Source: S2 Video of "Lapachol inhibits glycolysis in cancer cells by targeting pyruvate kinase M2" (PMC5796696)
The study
The authors treat cultured human melanoma cells with lapachol, a plant naphthoquinone, and examine its effects on energy metabolism, proliferation and survival, alone or combined with the mitochondrial protonophore 2,4-dinitrophenol (DNP).

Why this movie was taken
It is one of four live recordings of MEL103 cells (NRAS-mutant melanoma): control (DMSO vehicle), lapachol, DNP, and lapachol plus DNP. This file is lapachol alone (20 µM, applied overnight, about 12 h, before imaging). Cells were incubated with 5 nM TMRM before imaging; its fluorescence, shown in red, is used to assess mitochondrial membrane potential. Single panel, spinning-disk confocal, cells on glass at 37 °C and 5% CO2. The printed clock, read as h:min:s, runs from 00:00:00 to 03:58:00 over 120 frames, about 2 min apart; the methods instead state 3 min intervals for 3 h. No scale bar is visible in the frames supplied.

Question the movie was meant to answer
What happens to the mitochondrial TMRM signal over several hours in melanoma cells treated with lapachol alone?

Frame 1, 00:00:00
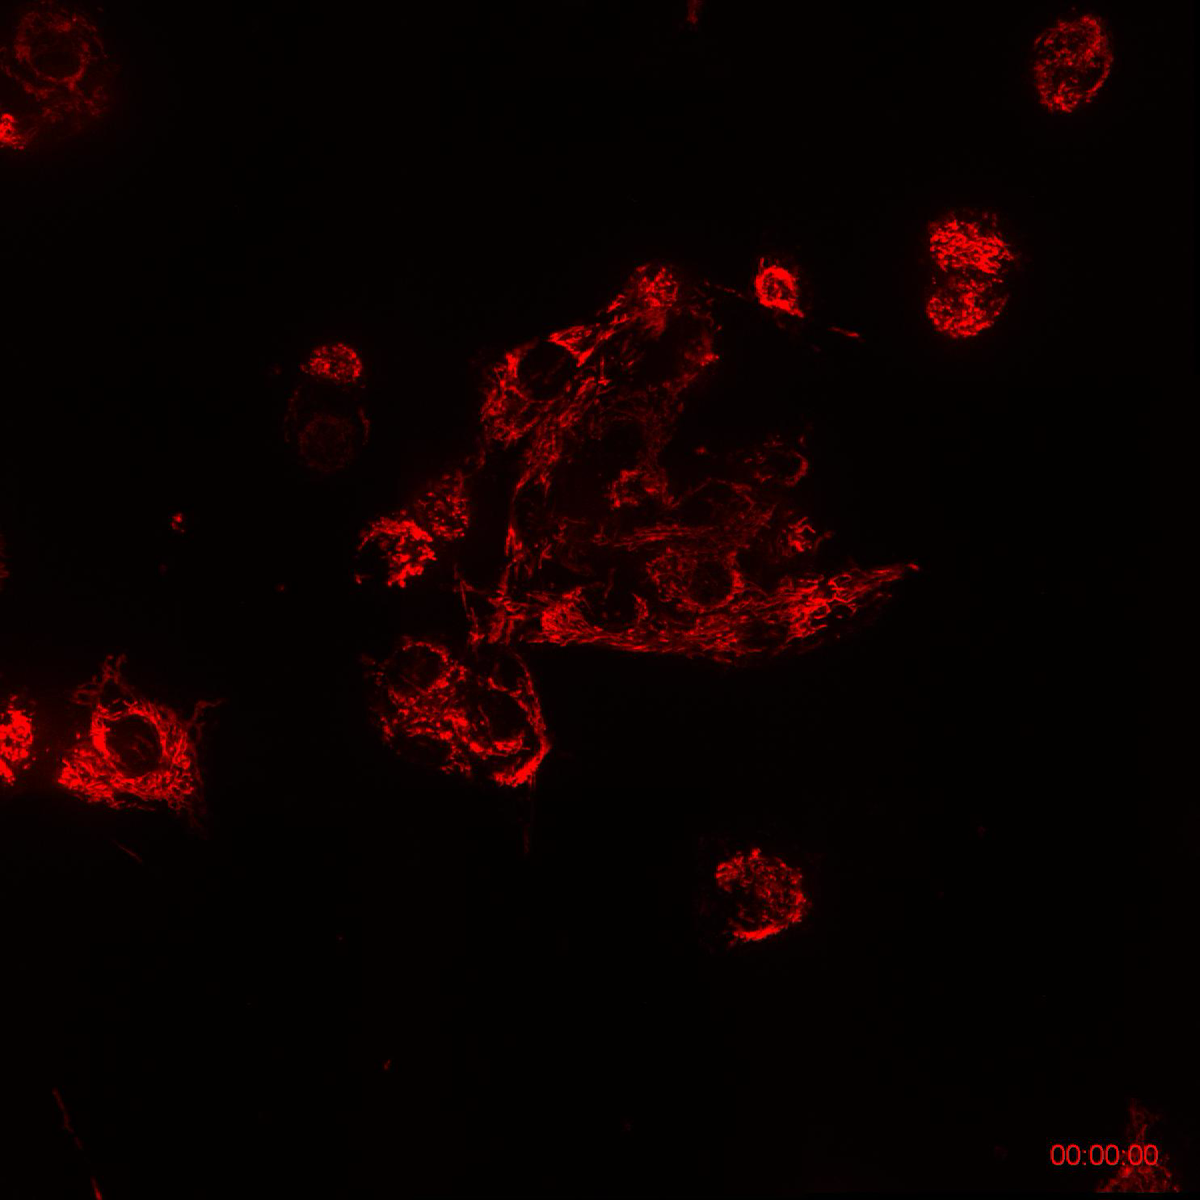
These MEL103 melanoma cells still maintain a mitochondrial membrane potential after about 12 h in lapachol: in most of them TMRM is concentrated in mitochondria surrounding dark, dye-poor nuclei. Normally the respiratory chain pumps protons out of the matrix, leaving it negative, and ATP synthase uses that gradient to make ATP. TMRM is a permeant cation that follows this voltage, and at 5 nM it should be below quenching, so depolarised mitochondria should lose dye and dim. In other work lapachol occupies the ubiquinone site of the mitochondrial enzyme DHODH [PMC12268739], and the related naphthoquinone shikonin lowers glycolysis in B16 melanoma cells [PMC6162216], so lapachol could plausibly act on mitochondria or on the fuel they receive. The movie asks whether the potential holds during continued exposure.

The population is already mixed. Spread cells in the central cluster and the polygonal cell at the far left carry long, filamentous mitochondria, some extending into processes, which argues against wholesale fragmentation. Several compact, rounded cells hold dense, clumped or granular mitochondria; they may be stressed, loosely attached or near division. One cell left of the cluster packs bright mitochondria into a cap at one end but shows only faint signal over the rest, so it is not wholly depolarised; most of it may be weakly polarised or partly outside the confocal plane. Without a vehicle control here, this frame shows that potential persists, not whether lapachol has raised or lowered it.

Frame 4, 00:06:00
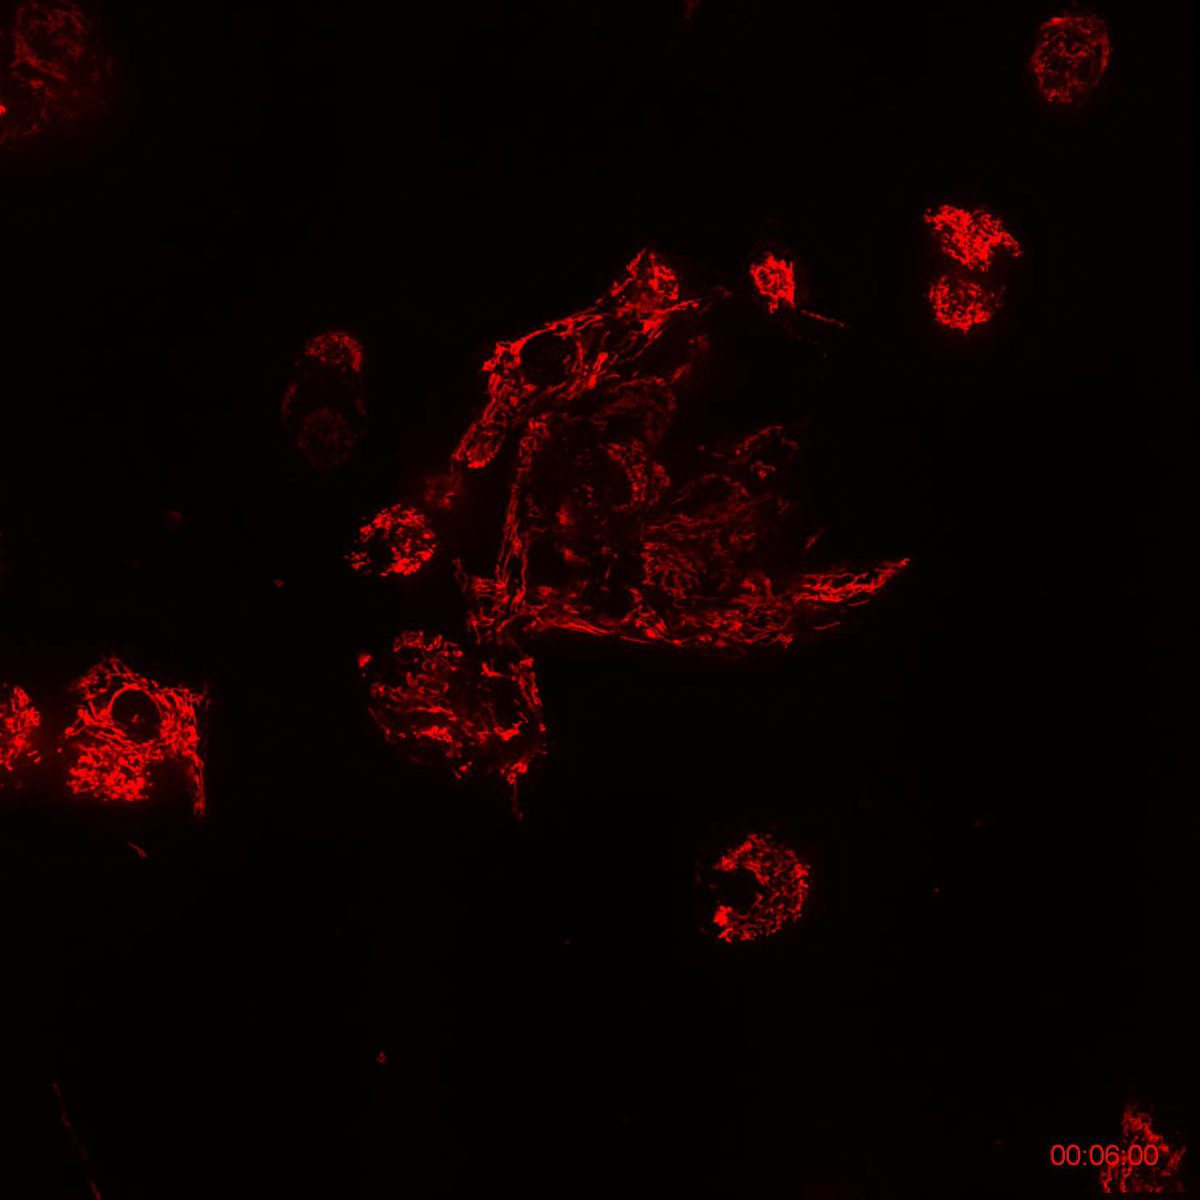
Most MEL103 cells hold their mitochondrial potential over these six minutes while actively rearranging their mitochondria. TMRM stays concentrated in distinct filaments and granules, with no field-wide loss into the cytosol. The upper cell of the cluster gathers polarised mitochondria into a lobe along its outer edge, and the far-left polygonal cell fills a corner extension with a column of mitochondria. This probably reflects transport along microtubules together with changes in cell shape, which suggests that these cells still have enough ATP for motor activity, whether from respiration or glycolysis.

The small cell wedged between the cluster and its rounded neighbour fades steadily. It may be depolarising, but it could also be leaving the optical section: the pair below the cluster loses its clear nuclear outlines while its mitochondria stay bright, so the plane sampled is changing. The gap between the two dense mitochondrial masses in the paired rounded cells becomes clearer, but their centres barely separate, so daughters pulling apart after division is only one possibility. The faint cell's bright cap loses roughly a quarter to a third of its TMRM signal while the rest of that cell stays steady, from local potential loss, spreading of the cap or focus.

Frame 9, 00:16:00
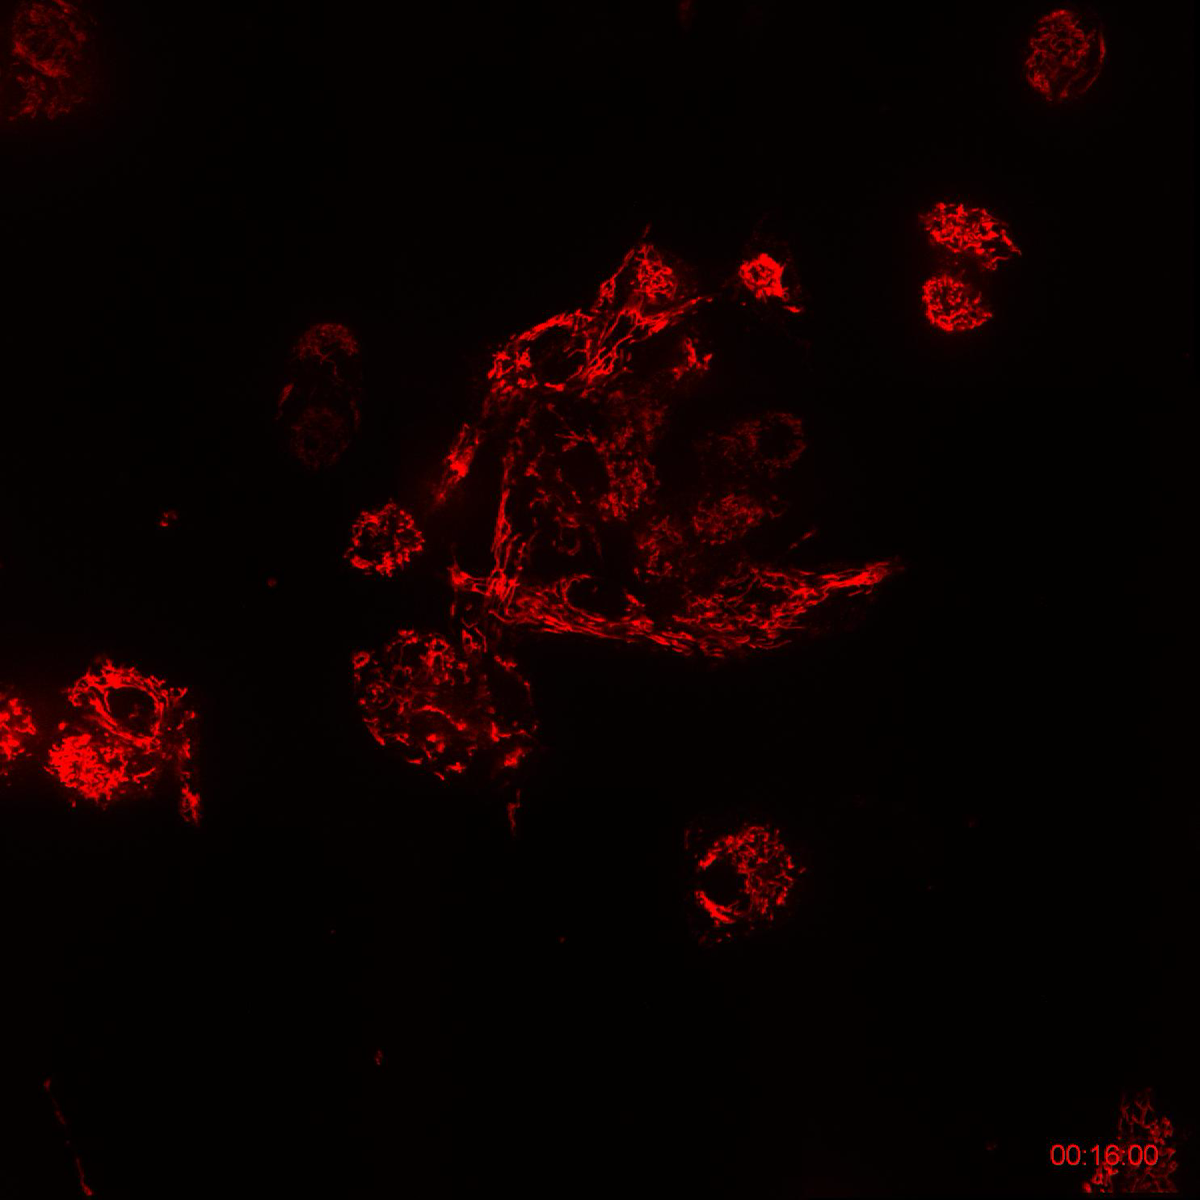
The MEL103 population still holds its mitochondrial potential while individual cells redistribute their mitochondria. TMRM stays in discrete filaments and granules, and the long networks along the cluster edge remain continuous, so these ten minutes show no general depolarisation or fragmentation.

The upper cluster cell thins its rounded lobe into a narrow process, with a string of polarised mitochondria reaching toward the small rounded cell. The patch I called a fading wedged cell now brightens in line with this process, so it is probably its tip, and depolarisation there looks unlikely. The polygonal cell's network thins on the side with the extension, leaving a mitochondrial cluster near its tip, while the adjacent mass grows denser. Motor transport, cortical contraction or focus could contribute.

The small cell beside the cluster becomes more compact as its thin process shortens, suggesting retraction. The faint cell's brighter cap dims gradually, consistent with local potential loss, though focus remains possible. The paired rounded cells do not separate further, leaving division unproven.

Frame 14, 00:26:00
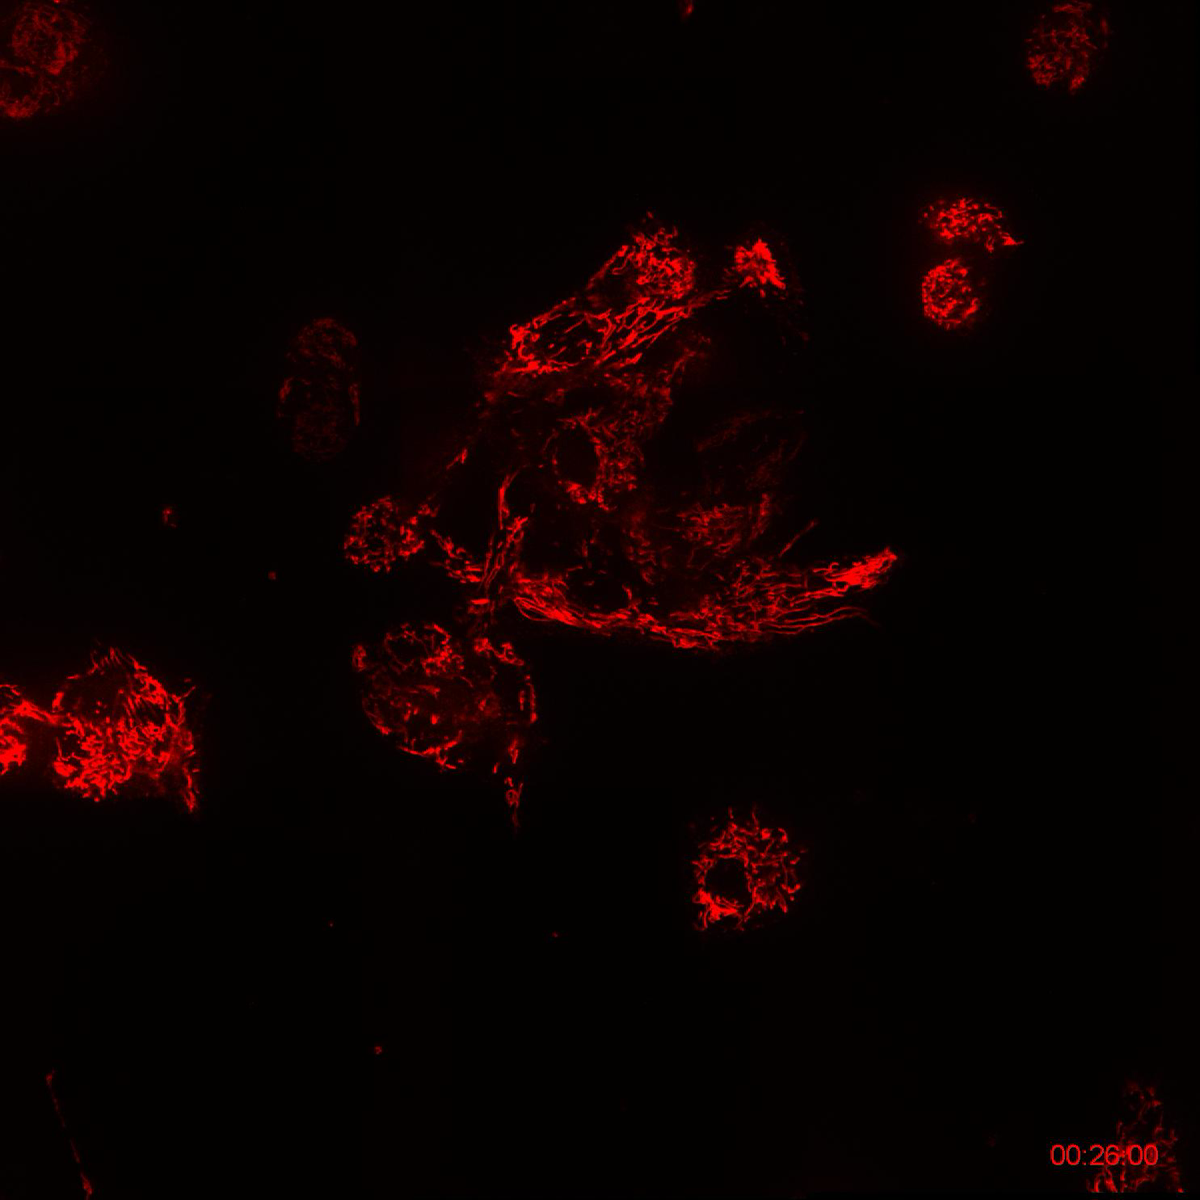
The MEL103 cells keep their mitochondrial potential while redistributing mitochondria between processes and cell bodies. The upper cluster cell's process toward the small rounded cell loses most of its mitochondria within about six minutes, leaving a few polarised fragments, while the network around its nucleus and in its outer lobe stays bright. That fits retraction or transport toward the cell body better than cell-wide depolarisation, although the process may also have left the focal plane. Late in the interval, the rounded cell gains a mitochondria-containing extension toward the cluster, probably a new protrusion.

The long lower cell gathers bright mitochondria at its far tip, perhaps to supply ATP locally; crowding there can raise TMRM signal without raising the potential. The polygonal cell's filaments now spread across its formerly clear nuclear region. One inner cluster cell dims as its nuclear outline disappears, while its neighbour's becomes clearer, so shifting height or focus is as likely as potential loss. The faint cell's cap stops dimming at about 20 minutes and spreads along the end of the cell, so much of its earlier loss may be packed mitochondria dispersing; a progressive loss of potential is not supported.

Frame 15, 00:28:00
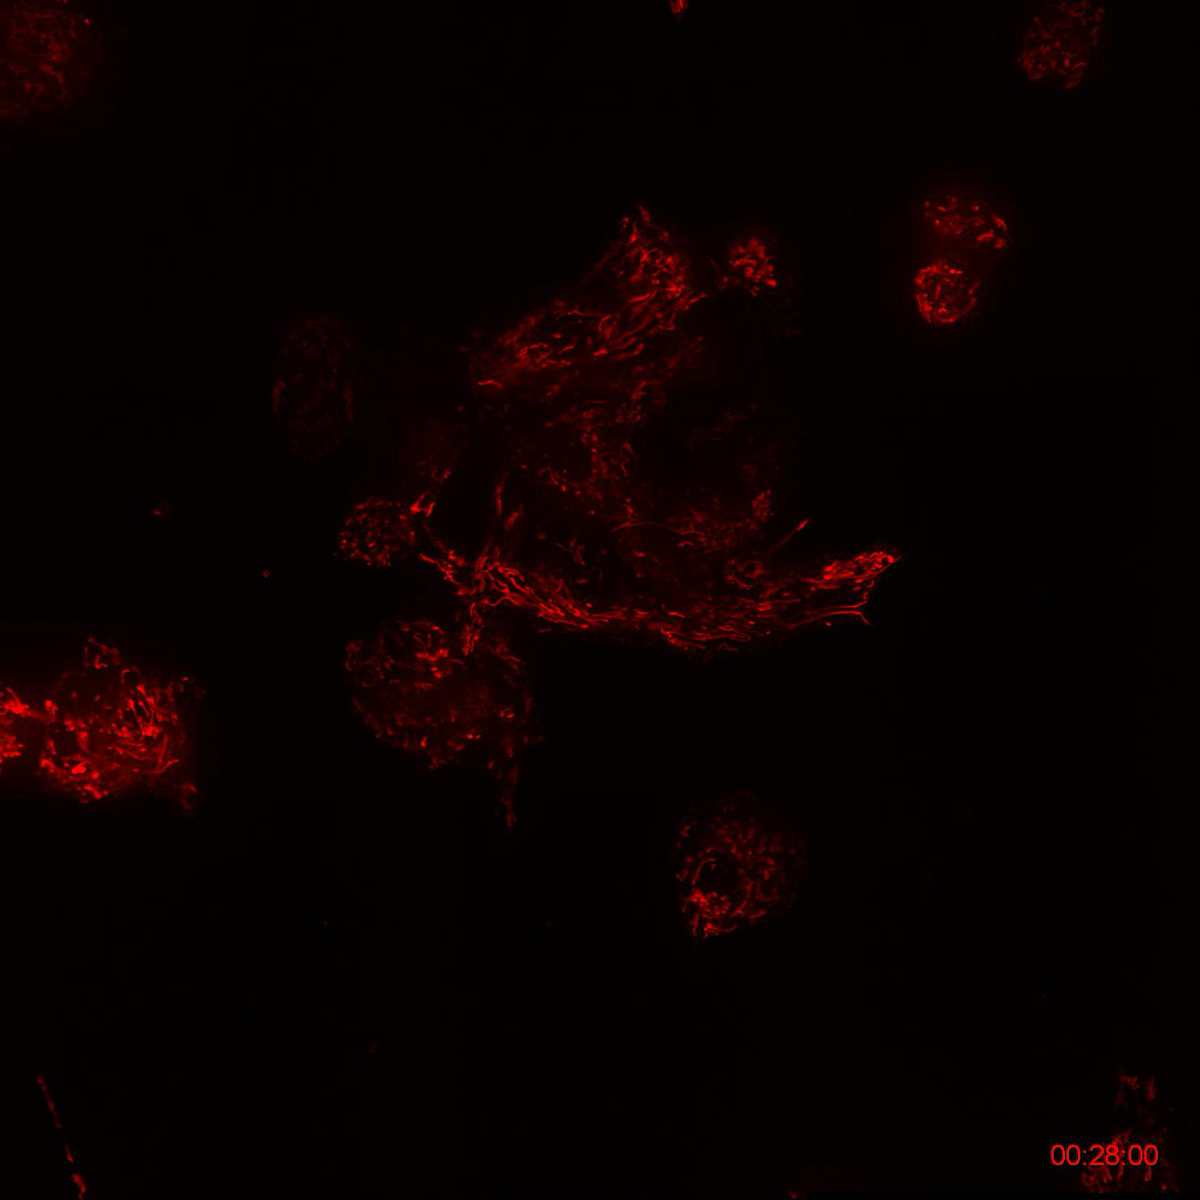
Nearly all the MEL103 cells lose TMRM brightness together within two minutes, yet their mitochondria remain distinct filaments and rods, so this is probably not a sudden collapse of potential. Lapachol has been present for over 12 h, and the faint cell's earlier decline was gradual and isolated, whereas this drop is synchronous. The whole field also shifts slightly, even small debris dims, and the inner cluster cell loses its nuclear outline, all pointing to a changed optical plane. A modest shared depolarisation cannot be excluded; recovery in later frames would argue against it.

The upper cluster cell's network now appears as shorter, separate rods, which could be fission but is equally expected when a section cuts a tilted network. The long lower cell keeps continuous filaments to its forked far end, arguing against general fragmentation. Of the paired rounded cells, the upper one loses more mitochondrial signal than its partner, probably because they sit at different heights.

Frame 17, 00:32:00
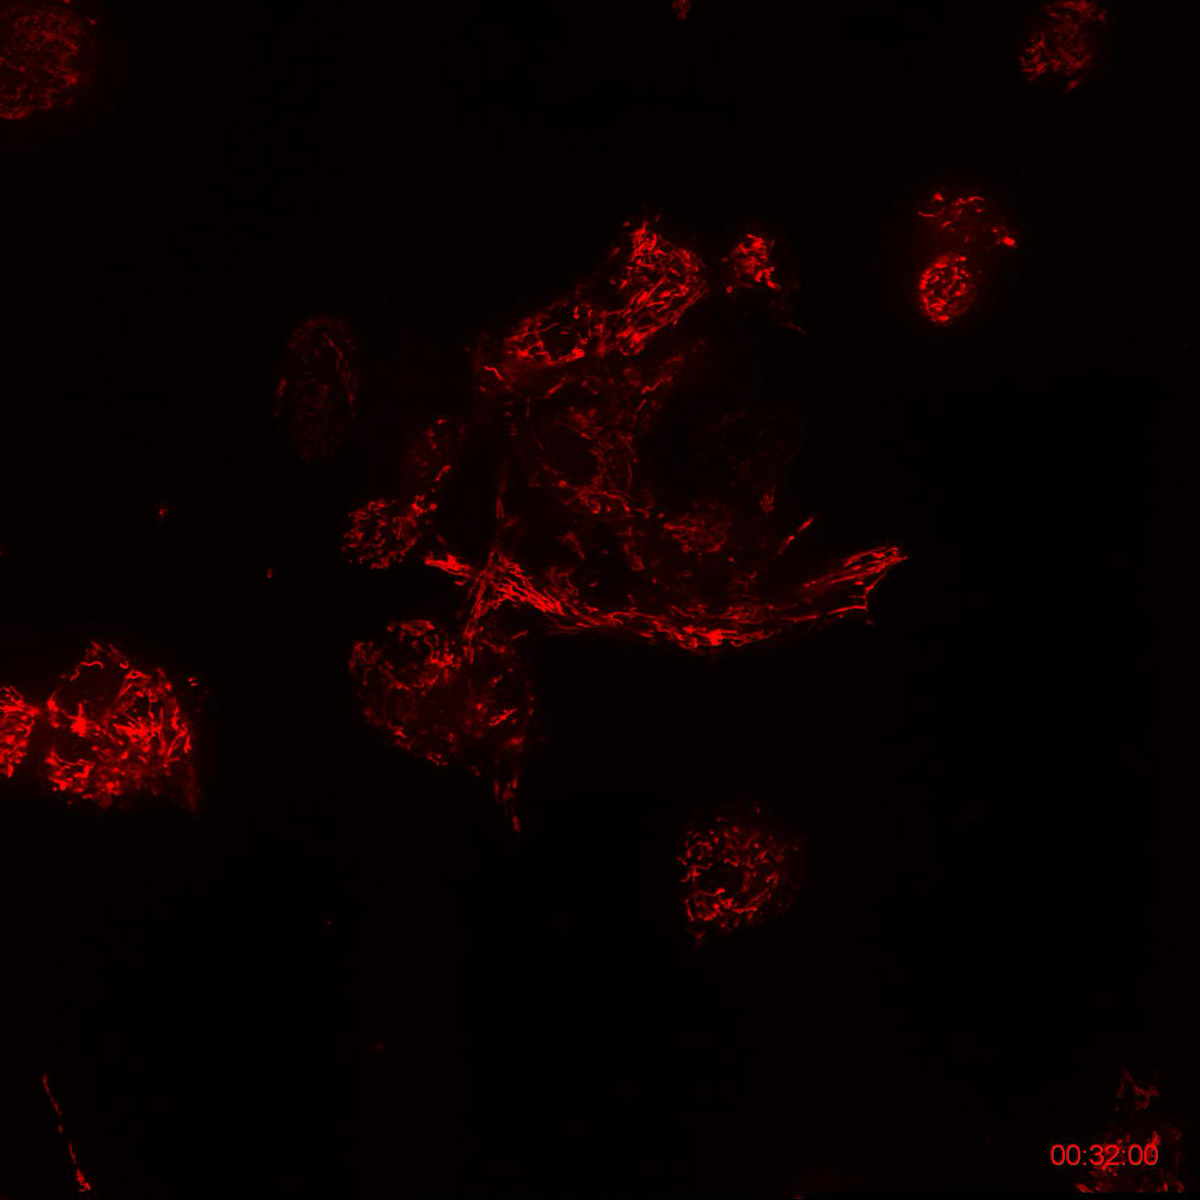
The MEL103 cells regain roughly half of their lost TMRM contrast across the field between 30 and 32 minutes, after staying dim for one more frame, so the earlier drop was most likely a focus change. A brief depolarisation shared by separate cells is a weaker explanation, because nuclear outlines and fine filaments sharpen along with the brightness. The upper cluster cell again shows a connected network around its nucleus, so its separate rods were probably a tilted network cut by the section, not fission.

The faint cell also brightens slightly and resolves short filaments along its edge, so some of its mitochondria remain polarised, though weakly.

The long lower cell's mitochondria now lie in a tighter, brighter bundle, consistent with alignment along microtubules or narrowing of the cell. Between the upper cluster cell and the rounded neighbour a beaded string of mitochondria remains, beside a dim round outline in the same place. The reach between them was therefore not fully withdrawn, and another cell may lie there above or below the section. The rightmost cell inside the cluster stays dim as its neighbours recover, from lower potential or greater height.

